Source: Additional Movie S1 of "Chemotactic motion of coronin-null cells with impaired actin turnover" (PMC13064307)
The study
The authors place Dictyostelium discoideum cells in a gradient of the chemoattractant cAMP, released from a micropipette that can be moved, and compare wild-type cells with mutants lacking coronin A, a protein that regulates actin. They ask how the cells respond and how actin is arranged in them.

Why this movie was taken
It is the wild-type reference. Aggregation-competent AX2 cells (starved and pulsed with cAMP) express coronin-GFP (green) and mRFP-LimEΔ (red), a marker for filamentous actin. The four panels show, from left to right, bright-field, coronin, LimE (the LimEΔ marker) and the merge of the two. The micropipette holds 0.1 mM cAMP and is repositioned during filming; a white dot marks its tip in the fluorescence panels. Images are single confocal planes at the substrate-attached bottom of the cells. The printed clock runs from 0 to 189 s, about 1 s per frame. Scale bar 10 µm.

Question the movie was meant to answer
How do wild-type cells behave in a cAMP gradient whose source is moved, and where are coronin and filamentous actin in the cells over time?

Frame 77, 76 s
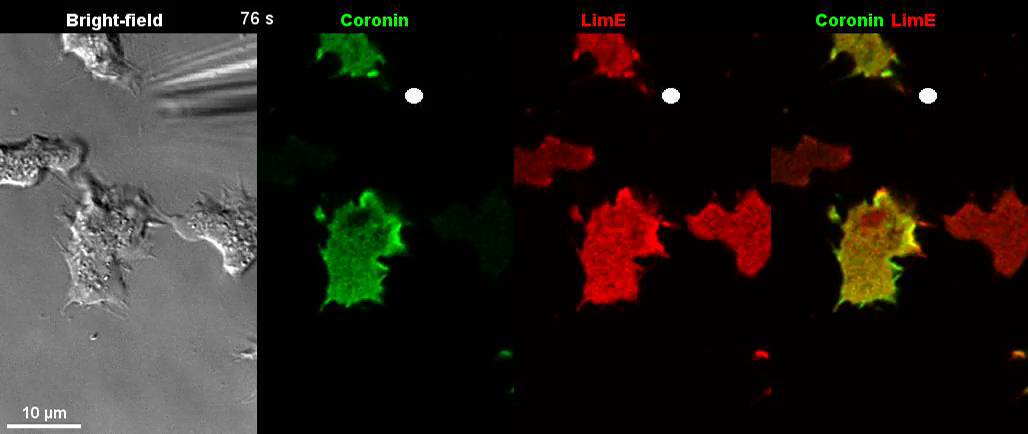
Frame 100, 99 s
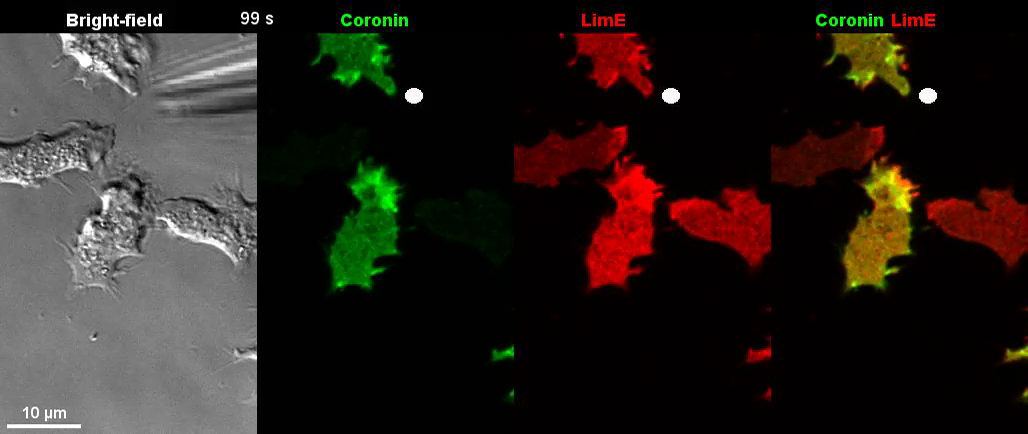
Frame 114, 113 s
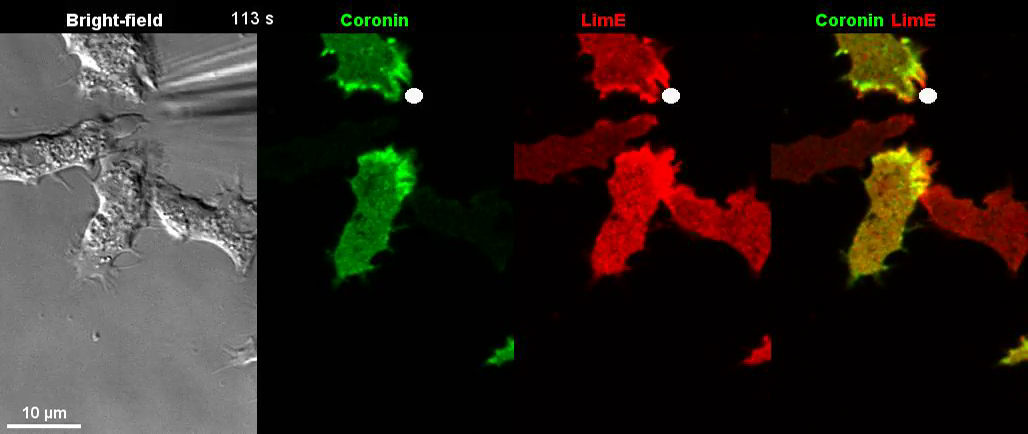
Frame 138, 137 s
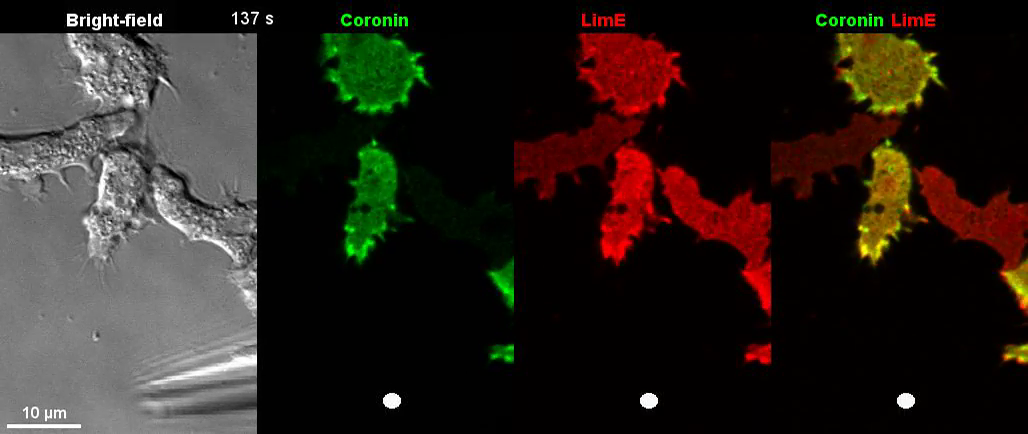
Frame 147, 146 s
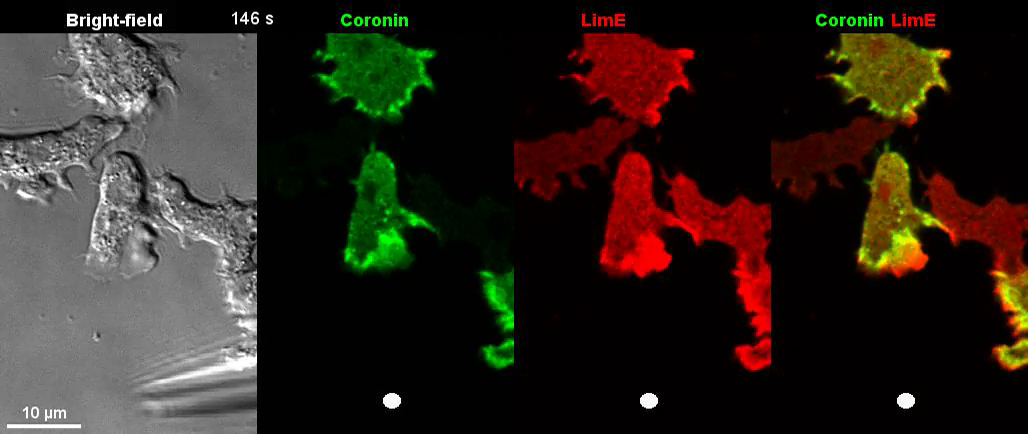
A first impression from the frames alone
One front shuts down before the source leaves while another cell keeps its own. Seen: the central cell's front has dimmed to LimEΔ spots by about 118 s, while the upper cell still has a LimEΔ-rich, coronin-backed front at the pipette tip and loses it only after the pipette moves. The upper cell is a built-in control, so a general failure of the source is unlikely. The local difference is contact with the right neighbour from about 108 s and two cells lying between this front and the tip. Inference: contact inhibition of protrusion, or shielding and degradation of cAMP by neighbours. Spontaneous pseudopod termination or lifting out of the plane remains possible.

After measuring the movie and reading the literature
The front lifts off rather than shutting down
In one cell, a leading edge seemed to switch off next to its neighbours, but the ordinary light image shows the same edge still advancing, so it most likely rose out of the thin slice in which fluorescence was recorded.

The deciding test, a z-stack of this front, does not exist, and this is one event in one cell. What follows is the best reading of what can be measured.

The first reader saw a leading edge lose its actin signal while the cAMP source was still in place and another cell kept its front. The dimming is real. With the pipette still, the central cell's coronin-bright area fell from 709 to 238 px between frames 114 and 120, and its LimE enrichment vanished. The upper cell stayed bright until the pipette had gone. Body brightness barely changed.

"Shut down" does not follow. In bright-field the same right-hand front keeps moving: its outer edge passes from x=168 at frame 115 to 184 at frame 121, about 2 µm, while the LimE edge falls back from 164 to 140, about 3 µm. The two edges stay within 3-11 px up to frame 116, then part to 43 px. Just outside the front, bright-field texture stays about three times background while LimE rises to 61 and returns to 5. Fluorescence was taken as one plane at the cell bottom, so the simplest inference is that this part rose out of it (about 70%).

Two results temper this. A sharpness ratio did not show the bright-field haze to be more blurred than in-focus cells, so its defocus is only by eye. And the same cell's earlier front showed a gap once, 22 px at frame 17, that closed by frame 19; such gaps are not peculiar to contact. Loss of actin in a lingering protrusion keeps about 20%.

The neighbour explanations fare worse. Only the right half was lost; a coronin cap stayed right behind the left neighbour and shrank later, with the upper cell's front, once the source moved. Contact with the right neighbour was there while the front was brightest, and the left neighbour, lying against the same cell, kept extending to the tip.

The front lasted about 18 s, near published pseudopod times. The same cell's coronin area also swung from 872 to 335 to 1056 px earlier, but its edge kept advancing then, so that is not a lost front.

The paper does not mention the event: Fig. 1 skips it and Fig. S1 shows averaged planes at other times. It does report, for coronin-null cells, protrusions extending above the substrate. None of the five other movies can repeat the wild-type case. It is best filed as a likely single-plane artefact.

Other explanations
Actin really lost in a protrusion whose outline lingers, including ordinary pseudopod turnover (about 20%). For: the front lasted about 18 s, near published values (about 12 s extension, PMC2729408; 16 ± 5.7 s lifetime, PMC7425996, a check, a different assay); sharpness test inconclusive. Against: bright-field keeps advancing for about 6 s. The same cell's earlier swing (872 to 335 to 1056 bright px, frames 2-35) is not a clean comparison: its front edge kept advancing then, so it shows variable coronin area, not a lost front.
Contact inhibition of protrusion (about 5%). For: contact is present. Against: contact precedes and accompanies peak brightness; the left neighbour, lying against the central cell, keeps extending to the tip.
Shielding or breakdown of cAMP (about 3%). For: the left neighbour's lobe comes between cell and tip. Against: the half beside open space dims, while the cap behind that neighbour persists. No cAMP measurement.
Stage focus or display change (about 2%). Against: the upper cell stays bright and body medians hold.

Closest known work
Nearest: PMC13064307 (source, opened): coronin-null protrusions extend towards cAMP above the substrate. Left over here: one possible wild-type example beside neighbours, not claimed as new.
PMC2729408 (opened): starved wild-type cells in a cAMP gradient extend each pseudopod for about 12 s; no neighbours.
PMC7425996 (opened): adhesion drives Scar/WAVE phosphorylation, a pseudopod timer; wild-type lifetime 16 ± 5.7 s under agarose with folate.
PMC7213982 (opened): contact-following in a non-chemotactic mutant; notes tail-following in wild-type streams; no front loss at a source.

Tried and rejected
Bleaching, dim-frame and whole-field focus explanations. Automatic contact gap failed. First bright-field area took in the right neighbour later; replaced in a check. Frames 124-125 excluded (moving pipette). Sharpness ratio failed to show defocus. My first use of the frame 2-35 coronin swing as a lost-front baseline was withdrawn after a check. S2-S4 are six-plane averages and cannot test a single-plane loss.

